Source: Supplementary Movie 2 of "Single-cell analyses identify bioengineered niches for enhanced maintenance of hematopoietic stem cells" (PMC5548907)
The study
The authors sort haematopoietic stem cells (HSCs) and three closely related multipotent progenitor populations (MPP1, MPP2, MPP3) from the bone marrow of C57Bl/6 mice, and compare their gene expression and their behaviour as single cells in culture.

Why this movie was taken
It is one of four example movies, one per population. By caption and file order this one starts from a single MPP1 cell (Lin- Kit+ Sca-1+ CD150+ CD48- CD34+); nothing in the frames names the population. The cell is in a 100 µm-wide microwell (the round outline) in basal serum-free medium with SCF and Flt3 ligand. Single panel, greyscale transmitted-light appearance, no fluorescent marker described. Images were taken with a 5x objective every 3 h; the printed clock runs from 0 h to 120 h over 41 frames. No scale bar. The authors scored cells as dead when they stopped moving on the microwell surface.

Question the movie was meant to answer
Does this single cell divide over five days in culture, and if so, when and how often?

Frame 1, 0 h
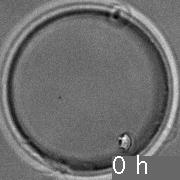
A single blood progenitor sits alone in its microwell, cut off from the bone marrow niche that normally controls whether it rests or divides. By caption order it is an MPP1, a multipotent cell just downstream of the HSC. In mouse marrow, MPP1s cycle more readily than HSCs, but many are in G0 at any moment. Here SCF is the main expected drive: it binds Kit, which the cell was sorted for, and signals through PI3K–Akt and MAPK to support survival and G1 entry. Flt3 ligand may add little, since MPP1s generally carry little Flt3. Leaving G0 means rebuilding ribosomes, growing and accumulating cyclin D–CDK4/6 activity, so a first division usually takes a day or more, with later ones faster. The experiment asks whether these cues are enough to trigger division; quiescence and death are the alternatives.

At 0 h the well holds one compact, refractile cell near the wall, about 8 µm across judged against the 100 µm well, as expected for a small, weakly adherent progenitor. Its bright body suggests an intact membrane. The small dark feature on its inner side could be a protrusion, attached debris or an optical edge. One still frame cannot show motility, and therefore viability by the authors' criterion, or cell-cycle phase.

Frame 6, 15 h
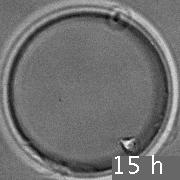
The progenitor is alive and actively remodelling its cortex, but it has not divided. It rounds up by 3 h, becomes angular at 6 h, tapers to a point at 9 h, is oval at 12 h and spreads into a three-cornered form by 15 h. It shifts by no more than about one cell diameter and ends near where it began. Passive drift could move a cell but would not keep reshaping it, so actin-driven protrusion and myosin contraction are the likely cause. SCF–Kit signalling through PI3K and Rac probably contributes, as it does in other blood progenitors.

The rounding at 3 h was not followed by a second cell, so it was not a completed division. There is no clear growth either. A division-free 15 h fits the lag expected for G0 exit or a long G1, but continued quiescence would look the same. The dark feature seen at 0 h is gone by 3 h, making a transient protrusion or optical edge likelier than firmly attached debris.

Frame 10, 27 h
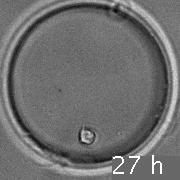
The progenitor has switched from reshaping in place to crawling, but it is still one undivided cell at 27 h. It travels about 13 µm by 18 h and 20 µm more by 21 h, turns back roughly 9 µm by 24 h, then nearly stops. With 3 h sampling, these are minimum path lengths. The immobile speck on the well floor rules out stage drift, and the changing direction argues against steady flow, so the cell is clearly alive.

At 18 h a thin tail trails behind the body, as expected when actin pushes the front forward and the rear detaches late. A faint particle remains where that tail ended, possibly shed membrane, though older debris is possible. A fine spike at 27 h suggests continued protrusion.

The body now looks slightly larger, about 9–10 µm. This could be growth in G1, but spreading or focus could also explain it, so cell-cycle entry remains unproven.

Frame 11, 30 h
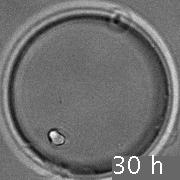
The progenitor has resumed crawling after its near-stop and now has a polarised, elongated body, but it is still one undivided cell at 30 h. Measured against the fixed specks on the well floor, because the whole well shifted in view, it moved at least 20 µm along the wall side of the well. Its pauses and restarts suggest intermittent amoeboid migration, probably with actin pushing one end while myosin II retracts the other. The long axis lies roughly along the net path, with a narrower, more refractile end on the side it travelled toward, though a single frame cannot show which end is leading now. The spike at 27 h is gone, so it was probably a short-lived protrusion.

The elongation, about 11 by 8 µm, could be mistaken for early cytokinesis, but one continuous outline with no clear cleft favours a migrating cell. Its projected area is little changed from 27 h, so there is no new evidence of growth.

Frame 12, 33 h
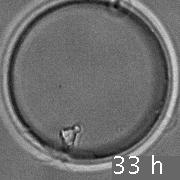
The progenitor has broken its elongated outline into an angular, many-cornered one, so its cortex is being reorganised rather than split in two. Relative to the fixed speck on the well floor, it moved at least 11 µm, in the direction its broader end faced at 30 h. Either that end was already leading and the narrow one was the rear, or the cell reversed its polarity.

The body now tapers toward the wall, and a rounded, refractile knob about 4 µm across sits at an inner corner. The knob is probably a bleb, where pressure from myosin contraction pushes out weakly attached membrane, or a uropod-like projection as seen in other migrating blood progenitors. It is too small to be a typical daughter cell, so I do not count a division. Stuck debris is possible. Blebbing can also begin apoptosis, but continued movement and a single knob without shrinkage argue against death so far. The next frames should show whether it retracts.

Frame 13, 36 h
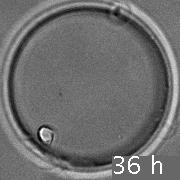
The progenitor has pulled in its knob and contracted into a compact, rounder body while still migrating; it remains one undivided cell at 36 h. Against the fixed speck on the well floor, it moved about 15 µm along the wall. No fragment or second cell is left where the knob was, which favours a reabsorbed bleb or uropod-like projection over a daughter cell or a shed apoptotic body. Debris that floated away is not fully excluded.

Its smooth, strongly refractile side faces the direction of net travel, while two small corners persist on the far side. This suggests a thicker, rounded cell with a rear not fully retracted, probably shaped by cortical actomyosin tension. Rounding could also be preparation for mitosis, but the corners argue against full mitotic rounding, and the similar shape at 3 h led to no division. At roughly 8 by 10 µm, the body shows no convincing growth, and its continued movement argues against death.

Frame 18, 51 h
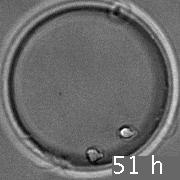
The progenitor has completed its first division: it is single at 48 h, and two cells about 25 µm apart occupy the well at 51 h. Mammalian mitosis usually takes about an hour, so 3 h leaves time for cytokinesis and for the daughters to crawl apart, and both daughters lie on opposite sides of the mother's last position. The compact, refractile daughter is clearly smaller than the mother. Its sister is flatter and angular, which probably reflects spreading rather than a different fate. Equally small fragments and a shrunken body would suggest apoptosis instead, but nothing here looks like that.

Before dividing, the cell ran at least 40 µm along the wall by 39 h, then stayed local. It was a smooth sphere at 42 h but angular and undivided at 45 h, so that rounding was not a completed mitosis. It looked modestly larger by 42–48 h, consistent with growth.

Quiescence is now excluded. Since S to M typically takes 10–15 h, the cell had probably committed by the mid-30s, with SCF–Kit the likely drive.

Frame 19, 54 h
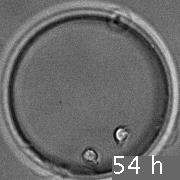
Both daughters have survived the first hours after division and are reshaping themselves, with no further division: two cells remain at 54 h. Measured against the fixed speck, each has moved about 6 µm inward from the wall, leaving their separation almost unchanged at about 24 µm. Such similar shifts could partly reflect shared drift, but both outlines changed too. The flat, angular daughter has rounded up, with a small point left on its wall-facing side, probably a rear tail being retracted by myosin. Its sister has become rounder, with a notch on one side that may be a membrane fold.

The daughters now look similar in size, about 9 µm across to the dark rim against 10–11 µm for the mother at 42–48 h, so their difference at 51 h was mostly spreading and gives no evidence of unequal division. The rounding is unlikely to be mitotic: at most 6 h after birth, both are probably in G1 or early S, even if SCF–Kit signalling keeps them cycling.

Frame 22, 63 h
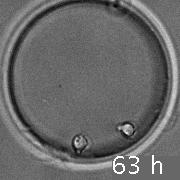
The two daughters have entered a phase of active crawling, one ranging much farther than its sister, and neither has divided by 63 h, 12–15 h after their birth. Measured against the fixed speck, they come within about 14 µm of each other at 57 h. By 60 h one has run roughly 39 µm to the opposite wall, then returns about 33 µm, while the other shifts only 5–8 µm per interval. This pairing assumes the shortest paths, as the cells could have swapped places unseen. Opposed, reversing movements rule out shared drift.

Both cells carry a small knob, mostly on the trailing side, as on the far-ranging cell at 60 h. This fits a uropod, a myosin-contracted rear, and favours that reading of the mother's knob at 33 h over debris. SCF probably supports this motility through Kit. The unequal ranging need not mean different fates. Body size has changed little, so cell-cycle progress remains hidden.

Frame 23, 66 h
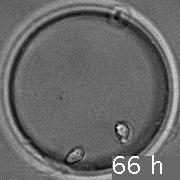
The daughters are still crawling and repolarising without dividing: two cells remain at 66 h, 15-18 h after their birth. Measured against the fixed speck, because the whole well shifted in view, the daughter farther from the wall moved about 8 µm inward, while its sister shifted only about 3 µm along the wall.

The farther daughter carried its knob on the side facing away from the wall at 63 h, but now has one on the wall-facing side, behind its net travel. A swung or rebuilt uropod, with myosin contracting the new rear, would explain this better than fixed debris. At about 4 µm, the knob is too small to be a typical daughter cell, so its narrow neck is not evidence of cytokinesis. The sister has lost its small knob and stretched into an angular wedge tapering toward the wall, probably by spreading.

Both outlines look somewhat larger than at 54 h, which could be growth toward a second division, but elongation could produce the same effect. Neither shows mitotic rounding.

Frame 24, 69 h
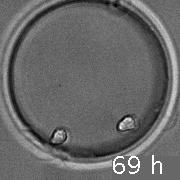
The daughters are drifting apart as crawling activity shifts between them, and neither has divided: two cells remain at 69 h, 18-21 h after their birth. Measured against the fixed speck, because the whole well shifted in view again, the sister near the wall moved about 10 µm along it, while the farther daughter moved only about 5 µm, back toward the wall. Their separation rose from about 34 to 44 µm. The previously quieter sister is now the more mobile one, so the unequal ranging up to 63 h looks like intermittent motility rather than a lasting difference between them.

The farther daughter has absorbed its knob into one broad, angular body and left no fragment, which supports a contractile uropod or bleb over a dying cell's debris. Its inner side is smooth and its corners face the wall, so its polarity has probably turned again. The sister is more compact, still tapering toward the wall. The corners argue against mitotic rounding in either cell, and growth remains uncertain.

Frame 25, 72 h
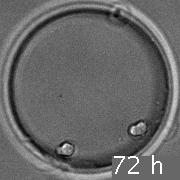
Both daughters are still migrating and have formed two-lobed bodies, but I count no completed second division at 72 h, 21-24 h after their birth. Measured against the fixed speck, because the whole well shifted in view, the farther daughter moved about 8 µm toward the wall and its sister about 4 µm along it, so their separation grew slightly to about 47 µm.

In each cell the smaller lobe lies behind the net movement, as expected for a uropod squeezed by myosin. The farther daughter's lobes are larger and its waist is notched mainly on one side. Early cytokinesis is possible at this age, but the unequal lobes and lack of a complete cleft favour a migrating cell. Separation into two bodies by the next frame would reverse that reading.

By moving off, this daughter has uncovered the faint particle that its mother left behind or exposed at 18–21 h, still at the same spot on the well floor. It is therefore old material stuck to the floor, not membrane shed in this interval.

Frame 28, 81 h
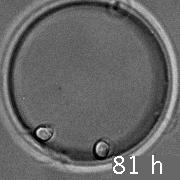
The two daughters are alive and have enlarged without dividing: each two-lobed body from 72 h is a single rounded cell by 75 h, and only two cells remain at 81 h, 30-33 h after birth. This confirms the lobes as migratory shape changes, probably myosin-squeezed rears, not cytokinesis.

Measured against the fixed speck, the farther daughter runs about 17 and then 12 µm toward its sister, which moves about 5 µm and then hardly at all, closing the gap to about 18 µm by 78 h. By 81 h they are about 38 µm apart, mostly because the sister ran about 20 µm along the wall, assuming shortest paths. The approach without visible contact gives no evidence of lasting attraction.

Both bodies are now about 10 µm across, compared with about 9 µm at 54–57 h. As both are compact, growth is likelier than spreading, though focus could contribute. Sphere-like rounding at 75 h produced no division. Since later cycles in blood progenitors can take a day or less, a prolonged G1 is possible, though nothing here reports cell-cycle phase or its cause. The old particle stays fixed on the floor.

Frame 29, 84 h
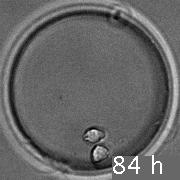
The daughters have come together by crawling rather than by dividing: two cells remain at 84 h, 33-36 h after their birth. Measured against the fixed speck, because the whole well shifted in view, the shortest pairing has one daughter running about 31 µm inward and across the well, while the other moves only about 3 µm. Their centres are now about 12 µm apart, the closest seen so far, and their edges may touch. Brief adhesion is possible, but a chance meeting in a confined well is enough to explain it.

So close a pair could pass for newborn sisters, but neither is smaller than at 81 h, and that reading would require the other cell to have vanished.

Both have lost their compact rounding. The far-runner is drawn out at both ends, with a small lobe on its trailing side, probably a retracting rear, while the other is angular with a ragged edge. Active actomyosin remodelling fits this better than mitotic rounding. Their outlines are larger, but spreading prevents a firm claim of growth.

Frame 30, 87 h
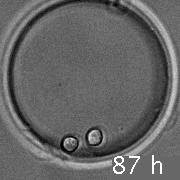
The two daughters have moved apart and drawn themselves into smooth, nearly spherical bodies, without dividing: two cells remain at 87 h, 36-39 h after their birth. Their centres are now about 16 µm apart with a clear gap between them, so any contact at 84 h was not a lasting adhesion. Measured against the fixed speck, because the whole well shifted in view, one daughter probably ran about 20 µm along the wall side while the other moved about 3 µm. A pairing of roughly 18 and 10 µm is almost as short, so I can no longer be sure which daughter is which.

The lobes and ragged edges of 84 h are gone, which suggests that protrusions were retracted and cortical actomyosin tension now dominates. Both cells could be rounding toward mitosis, but similar rounding at 42 and 75 h gave no prompt division. At about 10 µm each, they keep the size gained since 54 h, and neither is shrunken or fragmented as in apoptosis.

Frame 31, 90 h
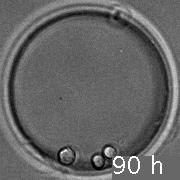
One of the two first-generation cells has completed the clone's second division, so three cells are visible at 90 h. Where a single cell about 10 µm across sat at 87 h, two rounded cells of about 8.5 µm now lie almost touching. Halving a 10 µm sphere's volume predicts two of about 8 µm, so this fits a roughly equal cytokinesis, and both bodies are too large and smooth for apoptotic fragments. Measured against the fixed speck, their midpoint is only about 7 µm from the parent's last position, suggesting a recent division before they crawled apart. The parent's rounding at 87 h may therefore have been preparation for mitosis.

This cycle lasted 36–42 h from the first division at 48–51 h. That is at least 6 h shorter than the first wait in culture, which may have included leaving G0, but still long. A prolonged G1 is likely; limited SCF–Kit drive is one possible reason.

The other cell moved about 3 µm and stays round, undivided and about 10–11 µm, so it could itself be close to mitosis. The sisters did not divide in the same 3 h interval, but how far apart they are cannot yet be judged. Since their identities were lost, I cannot say which one divided.

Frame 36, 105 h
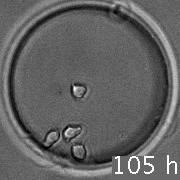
The second first-generation cell has now divided too, completing a four-cell clone: the large round cell of 90 h is a touching pair at 93 h, each cell about 8.5 µm across. The sisters divided less than 6 h apart after cycles of roughly 36–45 h. That is near-synchrony, within the 6 h limit used to call HSC sister pairs synchronous in similar microwell work (PMC7663432), and it is consistent with similar inherited cell-cycle state and shared SCF–Kit input. The rounding of both cells at 87 h was therefore probably preparation for mitosis.

The granddaughters resume crawling quickly. One from the earlier division has run about 26 µm along the wall by 93 h, and the newer pair has separated to about 18 µm by 96 h. By 99 h most are angular or carry a small knob, as expected for actin-driven protrusion with a contractile rear. They then mix, so I cannot follow lineages to 105 h.

All four survive, and none divides again by 105 h, 12–18 h after birth. Their outlines at 99–102 h are still about 9 µm, so there is little growth yet.

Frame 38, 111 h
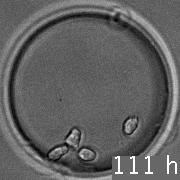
The four-cell clone is alive and still crawling, with no third round of division: four cells remain at 111 h, 18–24 h after birth. Measured against the fixed speck, one cell covers at least 40 µm by 108 h, whichever of the four it was; the shortest overall match is the central cell running to the opposite side of the well. It then slows to about 5 µm by 111 h, the same run-and-pause motility as its parents.

The other three stay grouped near the wall but rearrange within the group, and two appear to touch at 111 h. Weak adhesion or trapping by the wall could keep them together, and their shifting positions argue against a fixed cluster.

All four are elongated or angular, about 8–9 by 11–14 µm. Growth since birth at about 8.5 µm is probable, though spreading contributes. None shows mitotic rounding. If this cycle matches the previous 36–45 h, the next divisions would fall after the movie ends.

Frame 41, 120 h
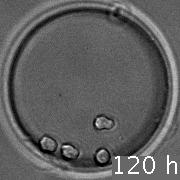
The clone ends the movie as four live, motile cells, without a third round of division 27–33 h after their birth. That is shorter than the previous 36–45 h cycle, so a long G1 or later phase is as plausible as cell-cycle exit.

Measured against the fixed speck, at least one cell runs about 25 µm between 114 and 117 h. By 120 h the shortest match has one running about 23 µm inward while three shift only 2–3 µm but still reshape. The runner has two unequal lobes, the smaller behind its travel, favouring a myosin-contracted rear over cytokinesis, although the movie ends before this can be tested. One wall-side cell has rounded to about 9 µm; such rounding has both preceded division and passed without it.

For this one clone, SCF and Flt3 ligand medium was compatible with survival and three divisions in two rounds (48–51, 87–90 and 90–93 h). Whether the progeny remain multipotent cannot be seen.

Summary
A blood progenitor leaves its niche with any quiescence or cycling state it already had, and must then use local cues to survive, grow and divide. Here SCF–Kit signalling is the likely main drive, though no signalling was imaged. The single cell, MPP1 by caption, stayed undivided for about two days. It reshaped in place to 15 h, then crawled in runs and pauses, probably by actin protrusion and myosin-driven rear retraction. It widened from about 8.5 µm in the first 12 h to about 10.5 µm at 42–48 h, which fits growth, and divided between 48 and 51 h. Its daughters crawled, repeatedly repolarised and grew from about 9 µm at 54–57 h to 10 µm at 87 h, when both were nearly spherical. One divided by 90 h and the other by 93 h, after cycles of roughly 36–45 h. The four progeny resumed crawling, widened from about 8.5 to 10 µm, and were all alive and undivided at 120 h, 27–33 h after birth. No cell died.

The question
Yes: this cell founded a clone of four through three divisions in two rounds. The first fell between 48 h (one cell) and 51 h (two), the second between 87 h (two) and 90 h (three), and the third between 90 h and 93 h (four). The first is close to the 53 h by which half of freshly isolated HSCs had divided in similar serum-free medium (PMC7663432). The movie answers clearly whether, when and how often this cell divided, to within 3 h. It does not show whether a third round would follow, whether the initial lag was G0 exit or long G1, which daughter divided first, or how typical this clone is of MPP1s.

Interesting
First, the second cycle (36–45 h) was only somewhat shorter than the initial lag. The companion MPP2 clone had a similar second cycle (39–45 h), whereas the MPP3 clone, also imaged every 3 h, cycled in about 15–21 h. So the culture and imaging do not by themselves force slow cycling, if the medium was the same; the cell's own state is the likelier cause, perhaps a long G1 or a return to G0. These are single example clones. FUCCI reporters, SCF titration or added thrombopoietin, with an unimaged control, would separate the causes.

Second, the daughters divided less than 6 h apart, perhaps through inherited cell-cycle state, although their shared well could also synchronise them. The companion MPP2 sisters divided within one 3 h interval. Two pairs cannot exclude chance. Many sister pairs should be compared with unrelated cells sharing wells, and with sisters separated after birth.

Third, knobs of about 4 µm appeared and were reabsorbed, mostly behind net movement, as at 66 h. They are probably uropods (moderate confidence), but blebs remain possible. Faster imaging with labelled actin, myosin and CD44, plus ROCK or myosin II inhibition, would test this. The result matters for automated scoring, because two-lobed migrating cells resemble cytokinesis.

